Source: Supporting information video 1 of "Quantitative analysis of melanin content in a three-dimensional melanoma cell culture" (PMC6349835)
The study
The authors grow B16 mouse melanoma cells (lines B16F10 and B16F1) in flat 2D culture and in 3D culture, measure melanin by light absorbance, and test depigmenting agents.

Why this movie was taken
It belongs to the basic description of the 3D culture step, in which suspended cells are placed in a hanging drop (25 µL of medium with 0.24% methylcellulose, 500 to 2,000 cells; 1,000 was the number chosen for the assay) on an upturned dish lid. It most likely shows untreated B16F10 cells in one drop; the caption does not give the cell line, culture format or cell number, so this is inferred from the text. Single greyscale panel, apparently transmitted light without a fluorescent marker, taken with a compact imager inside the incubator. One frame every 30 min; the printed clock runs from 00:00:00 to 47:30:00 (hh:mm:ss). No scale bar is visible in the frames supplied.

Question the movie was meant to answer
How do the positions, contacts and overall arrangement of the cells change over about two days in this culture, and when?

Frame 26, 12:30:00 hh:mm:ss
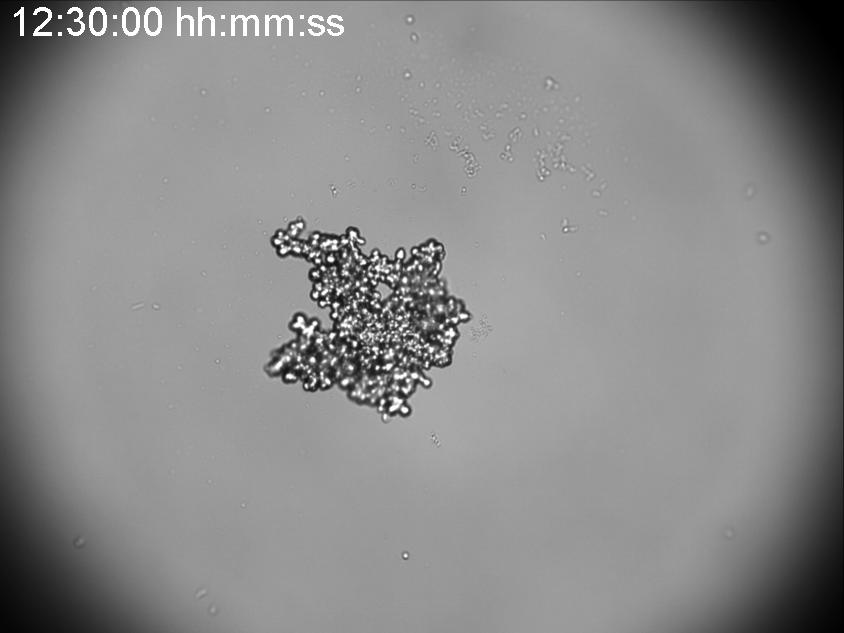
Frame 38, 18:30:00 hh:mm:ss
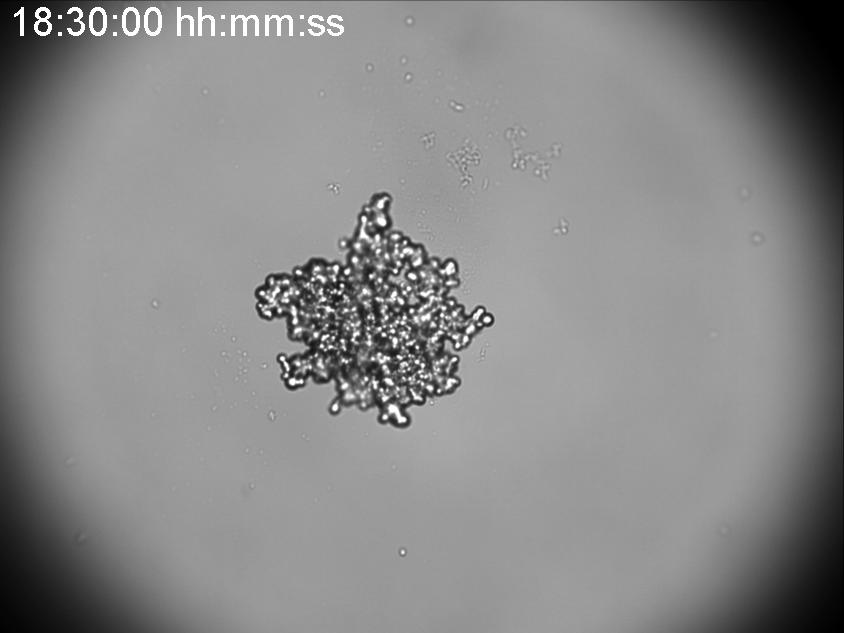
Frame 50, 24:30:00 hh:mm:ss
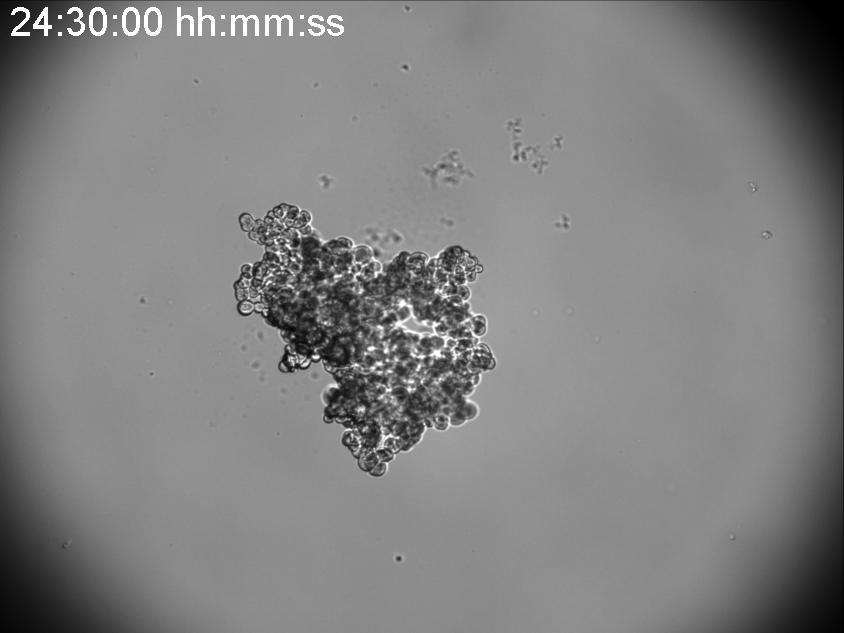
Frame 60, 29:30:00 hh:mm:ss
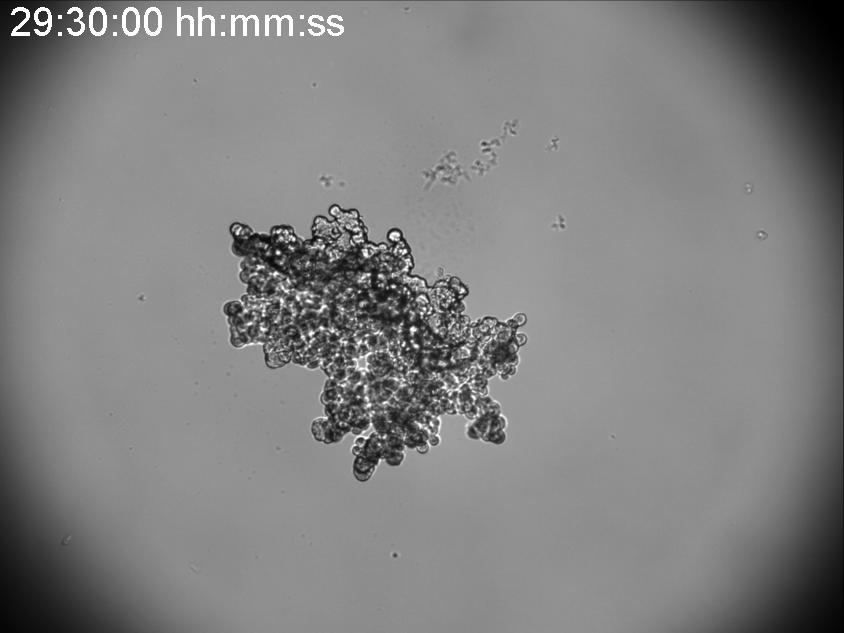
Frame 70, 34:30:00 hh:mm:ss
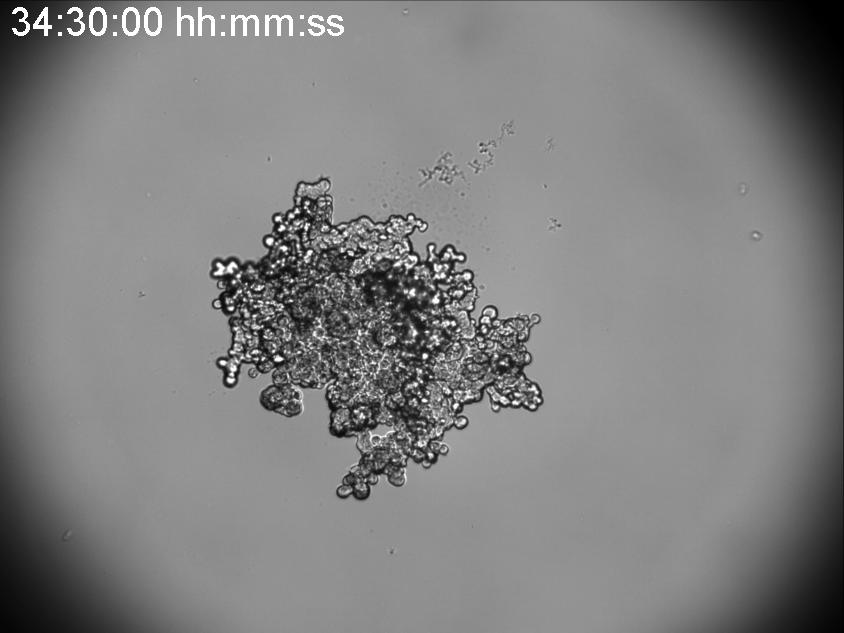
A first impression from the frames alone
Footprint regrows about fourfold from an early minimum, with thickening but never rounding. Frames: the group is smallest near 09:30, then widens almost throughout the remaining 38 h and ends larger than the starting raft, while its interior gets denser and its rim stays lobed. Established: many lines in hanging drops compact into a sphere before growing. Inference: proliferation with weak, quickly exchanged adhesion makes the tissue behave like a growing sheet with low surface tension, so growth starts before compaction is complete. Unfolding could supply part of the area, and no mitosis is identifiable.

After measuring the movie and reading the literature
Melanoma clump shrinks, then grows about fourfold
In one hanging drop, mouse melanoma cells gather into a small clump by about 9.5 hours and then spread to about four times that area by two days without rounding, which the source paper already shows and describes as growth in the form of a sheet.

What cannot be settled here comes first: whether cell number rises. No division is visible, there is one focal plane, and no division-blocked movie exists. My attempt to measure late cell size failed.

What is seen is a clump that shrinks and then regrows without rounding, in 2 of 2 aggregates. In the hanging drop the outline falls from about 68,000 pixels to a shallow minimum of about 24,000 at 09:30, then reaches about 99,000 at 47:30. That is 4.0-fold, or 3.8 to 4.1 across thresholds. In the second movie, which matches the paper's round-bottom well, the minimum is also near 09:30 but the rise is only about 2.4-fold. So the fourfold size belongs to one drop.

Part of the curve is optical. At 24:30 focus and illumination change and area jumps 14-16% in one step. Thirteen debris points show that the image scale itself rose by 4.2%, or about 8.7% in area; my earlier judgement by eye had missed this. Slow drift the other way roughly cancels it up to frame 80; later scale is not measurable. Removing the whole step leaves about 3.5-fold (inference). 'Thickening' is weak: most darkening comes before regrowth.

Proliferation is the likeliest source of the growth. About 690 starting cells in their first gapped layer would cover about 76,000 pixels, less than the final area, which is several layers deep in places. This holds for cells of 9 to 12 pixels; at 14 or more the original cells could cover the final area in one layer, and some rim cells look that large mid-movie. Unfolding contributes as arms open between 9.5 and 14.5 h. Weak adhesion as the reason for not rounding is plausible but untested.

The authors report this already: an aggregate in about 12 hours, then continuous growth 'as a sheet ... rather than as a spherical compact', with stills in Fig 3A and a growth curve in Fig S3. The S3 picture could not be opened. Elsewhere, B16F10 hanging-drop clumps are called grape-like with poor cell contact (PMC12597809), and half-hourly area curves have been split into aggregation, compaction and growth (PMC6361217).

Verdict: the observation is real, and the authors describe and explain it. Only the half-hourly curve and the minimum near 9.5 h are added, from one aggregate per vessel. Low interest.

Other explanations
1. Unfolding of a folded raft: arms visibly open and turn between 9.5 and 14.5 h, so it contributes. As sole cause it conflicts with the area budget only if cells stay about 9-12 px wide. About 10% as main cause.
2. Larger cells (swelling or hypertrophy), alone or with unfolding: suggested by eye; the size test failed. About 10% as main cause.
3. Image-scale and focus change: real at 24:30, about +8.7% in area out of a 14-16% step. The rise continues on both sides and the drift elsewhere is opposite in sign. Below 3% as main cause.
4. Tilt or rotation: explains short-term wobble and perhaps the rest of the 24:30 step, and may deepen the minimum; not a rise over 38 h. Below 5%.
5. For non-rounding: methylcellulose or vessel shape rather than weak adhesion. Not excluded. Non-rounding in the second vessel makes drop shape alone less likely; whether that well contained methylcellulose is not stated in the Methods passage read.

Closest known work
Nearest: PMC6349835 (source, opened): same movie, same growth without rounding, same sheet explanation. Left as new: only the half-hourly curve and the minimum at about 9.5 h, from one aggregate per vessel.
PMC6361217 (passages opened): projected area every 30 min for 48 h, split into aggregation, compaction and growth; in 4T1 'compaction was overcome by the beginning of growth after 24 h'. Same kinetics; other cell lines, and 4T1 becomes spherical.
PMC12597809 (passages opened): B16F10 hanging-drop spheroids are 'grape-like', roundness 0.613, poor cell-cell contact; same line and shape, no contraction-then-regrowth course in the passages read.
PMC6009088 (passages opened): B16.F10 spheroids in methylcellulose U-bottom wells, area growth followed from day 3; no early phase.
PMC5400613 (abstract only, not opened): tight versus loose aggregates in liver cancer lines.

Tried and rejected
My first view that magnification did not change at 24:30 was wrong: debris positions show +4.2% linear. Refocus and scale change as the whole cause: rejected. Threshold choice: rejected in both movies. Pure unfolding: disfavoured, but not excluded if cells enlarge. Rim-cell size by circle fitting: failed. Late counts of cells or divisions: not possible, layers overlap and are defocused. Darkness as thickness: rejected as quantitative. Fig S3 picture: not viewable.

